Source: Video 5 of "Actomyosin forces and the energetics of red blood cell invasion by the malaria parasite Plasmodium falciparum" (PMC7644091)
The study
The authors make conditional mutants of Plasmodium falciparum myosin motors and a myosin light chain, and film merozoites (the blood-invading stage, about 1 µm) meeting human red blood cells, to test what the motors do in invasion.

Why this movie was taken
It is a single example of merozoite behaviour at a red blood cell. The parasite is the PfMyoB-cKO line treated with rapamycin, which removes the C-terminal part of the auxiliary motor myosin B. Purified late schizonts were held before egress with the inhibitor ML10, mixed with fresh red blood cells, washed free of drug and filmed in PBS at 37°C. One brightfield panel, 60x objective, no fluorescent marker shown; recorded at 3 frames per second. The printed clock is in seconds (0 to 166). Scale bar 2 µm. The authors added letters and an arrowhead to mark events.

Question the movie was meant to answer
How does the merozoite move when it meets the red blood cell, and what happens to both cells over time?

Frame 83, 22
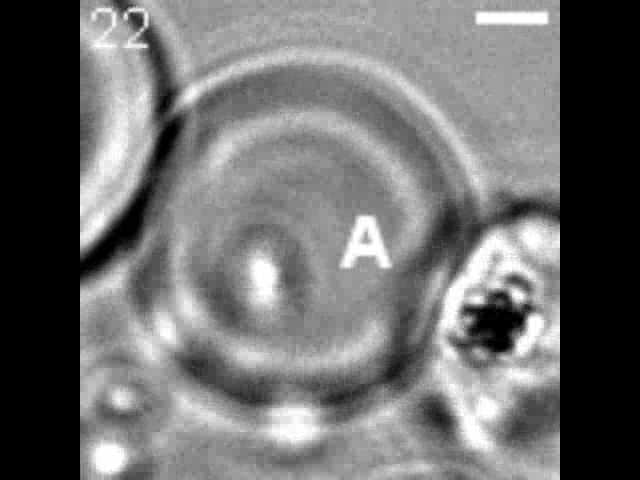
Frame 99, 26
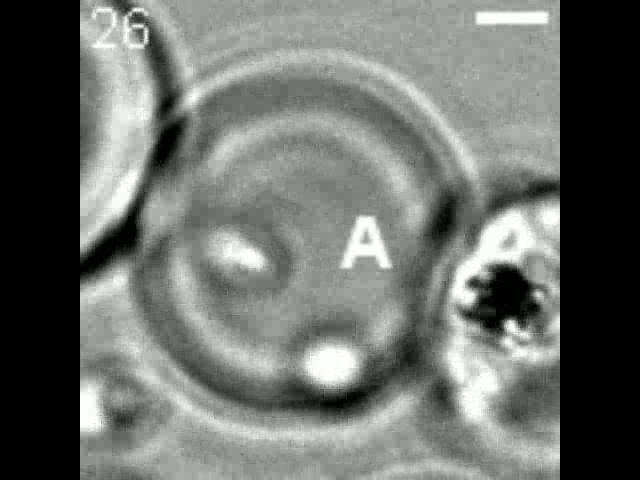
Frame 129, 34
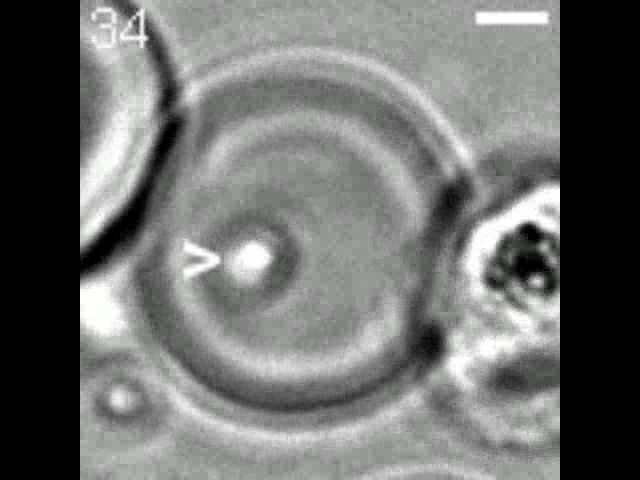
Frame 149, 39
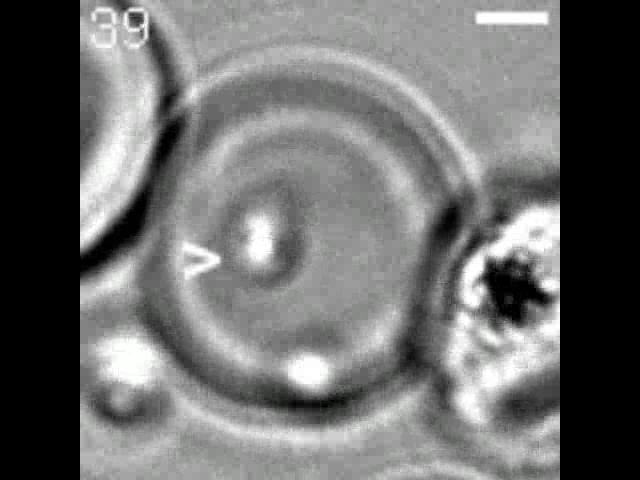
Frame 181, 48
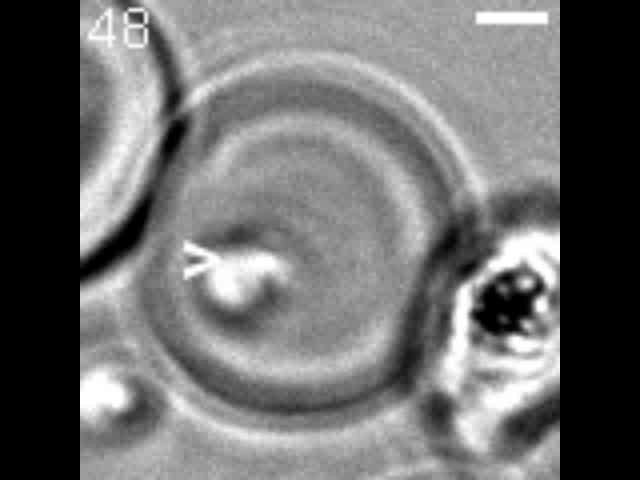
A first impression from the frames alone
The attached merozoite turns persistently in one direction on the spot. Seen: from 26 to 34 s the long axis turned about 300° in one sense (clockwise as displayed) while the centre moved less than about 1 µm. It turned the same way again at 37-39 s and 50-53 s, and rocked with little net turn at 40-45 s. One large step near 30 s has an ambiguous direction. Established: merozoites have a chiral actomyosin and microtubule architecture, and related zoites move with a fixed handedness. Inference: a motor pulling around an off-centre grip could produce one-way spinning, whereas free tethered tumbling should reverse often. This would be a visible motor output before junction formation in a cell meant to have truncated myosin B.

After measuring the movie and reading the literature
Malaria parasite turns one way before entry
In one video, a malaria parasite stuck to a red blood cell turned on the spot, mostly clockwise, through more than one full turn before entering; the authors published this video to show that "swirling", and I found no direction or rate given in what I read of their paper.

What could not be tested comes first: no movie here shows an attached merozoite face-on with its motor or actin blocked, so the cause of the turning is open.

The motion is real in 1 of 1 merozoite in this movie. On the flat face of a red cell its body appears two-lobed, and its axis can be tracked every 0.53 s. From 26 to 34 s the axis turned 298° clockwise as displayed, with 13 of 14 steps in that sense and the centre within about 1 µm. By 47 s the total was about 500°, 30 of 38 steps clockwise, which an unbiased random walk with the same step size rarely gives (p = 0.0003).

Several measurements weaken this. One step near 30 s can be read either way. The brighter, fatter end supports clockwise, but weakly. If that step is reversed, the 26-34 s bias is no longer significant (p = 0.47), and the 26-47 s bias is marginal (p about 0.045). From 40 to 45 s the body only rocked. The claimed repeat at 50-53 s is not significant (p = 0.19) and follows an overlap with another merozoite.

In S4, a second MyoB-cKO merozoite turned 191° clockwise before entry, but this was the best of seven overlapping windows and is about 0.05 after correction; the earlier windows showed no drift. S1-S3 could not be tested because the merozoites were at the edge or crowded. Two cells of unknown host face cannot establish handedness.

A motor-driven swirl is the likeliest cause. Turning continued from 28 to 39 s with no neighbour seen in contact, and corkscrew merozoite gliding is reported to need actin 1 and GAP45. Passive tumbling and nudging remain possible.

The behaviour is not new. The video was published to show it: its legend is titled "swirling motility before and during invasion", the arrowhead marks it, and wild-type merozoites are said to behave similarly, which argues against a special role for myosin B. The Discussion links it to helical gliding, and S3 Fig C shows swirling after entry began. Related rotation and apical pivoting are described in P. knowlesi.

What is left is a rate and direction for one cell: about 37°/s at first, one sense, fading before entry. Scoring direction across the authors' several hundred events, by host face and with actin inhibition, would settle whether it is handed. I score it low.

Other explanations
1. Passive tethered rotational diffusion, about 20%. For: free micron-sized bodies turn tens of degrees per step by my Stokes estimate (inference); reversing the ambiguous step removes the 8 s significance. Against: 30 of 38 steps clockwise, p = 0.005-0.0003 as tracked.
2. Flow or nudging by passing merozoites, about 10%. For: one passes on the left at about 23-27 s and one overlaps at about 46-50 s. Against: clockwise turning goes on from 28 to 39 s with none seen in contact. Flow was not measured.
3. Tilt through the focal plane seen as in-plane turning, about 5%. For: low axis ratio (1.25-1.4) at 33-36 s. Against: ratio 1.8-2.5 for most of 26-32 s and 39-46 s.
4. Loss of myosin B as the cause: not supported; the legend says WT behaved similarly, though no WT movie is supplied to check.

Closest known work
PMC7644091 (source, opened): nearest; same cell, same motion, named swirling. Left over: direction and rate in this one cell.
PMC13212327 (review, opened passages): merozoite gliding with corkscrew motion, readily seen in P. knowlesi, not discernible in P. falciparum because of size, impaired by loss of actin 1 or GAP45 (citing Yahata 2021, not opened). Differs: gliding on a substrate, not turning on the spot.
PMC10393984 (opened passages): P. knowlesi merozoites glide on red cells, a chiral DBPα stripe rotates during gliding, stationary merozoites pivot on the apex. Differs: larger species; roll and pivot, not repeated in-plane turning.
PMC3515438 (opened passages): rapid merozoite rotation after entry. Differs in timing.
PMC3323635 (Babesia gliding): abstract only.

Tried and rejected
Reversing the ambiguous step: 8 s bias lost (p = 0.47), 21 s bias weakened (p about 0.045); end-polarity favours clockwise but is weak. 50-53 s as an independent repeat: not significant. 47-50 s angles: rejected, two merozoites merge. S1-S3 as motor controls: geometry prevents it. S4 as a firm repeat: rejected, window chosen after looking. Halo direction as a body marker: does not follow the axis.

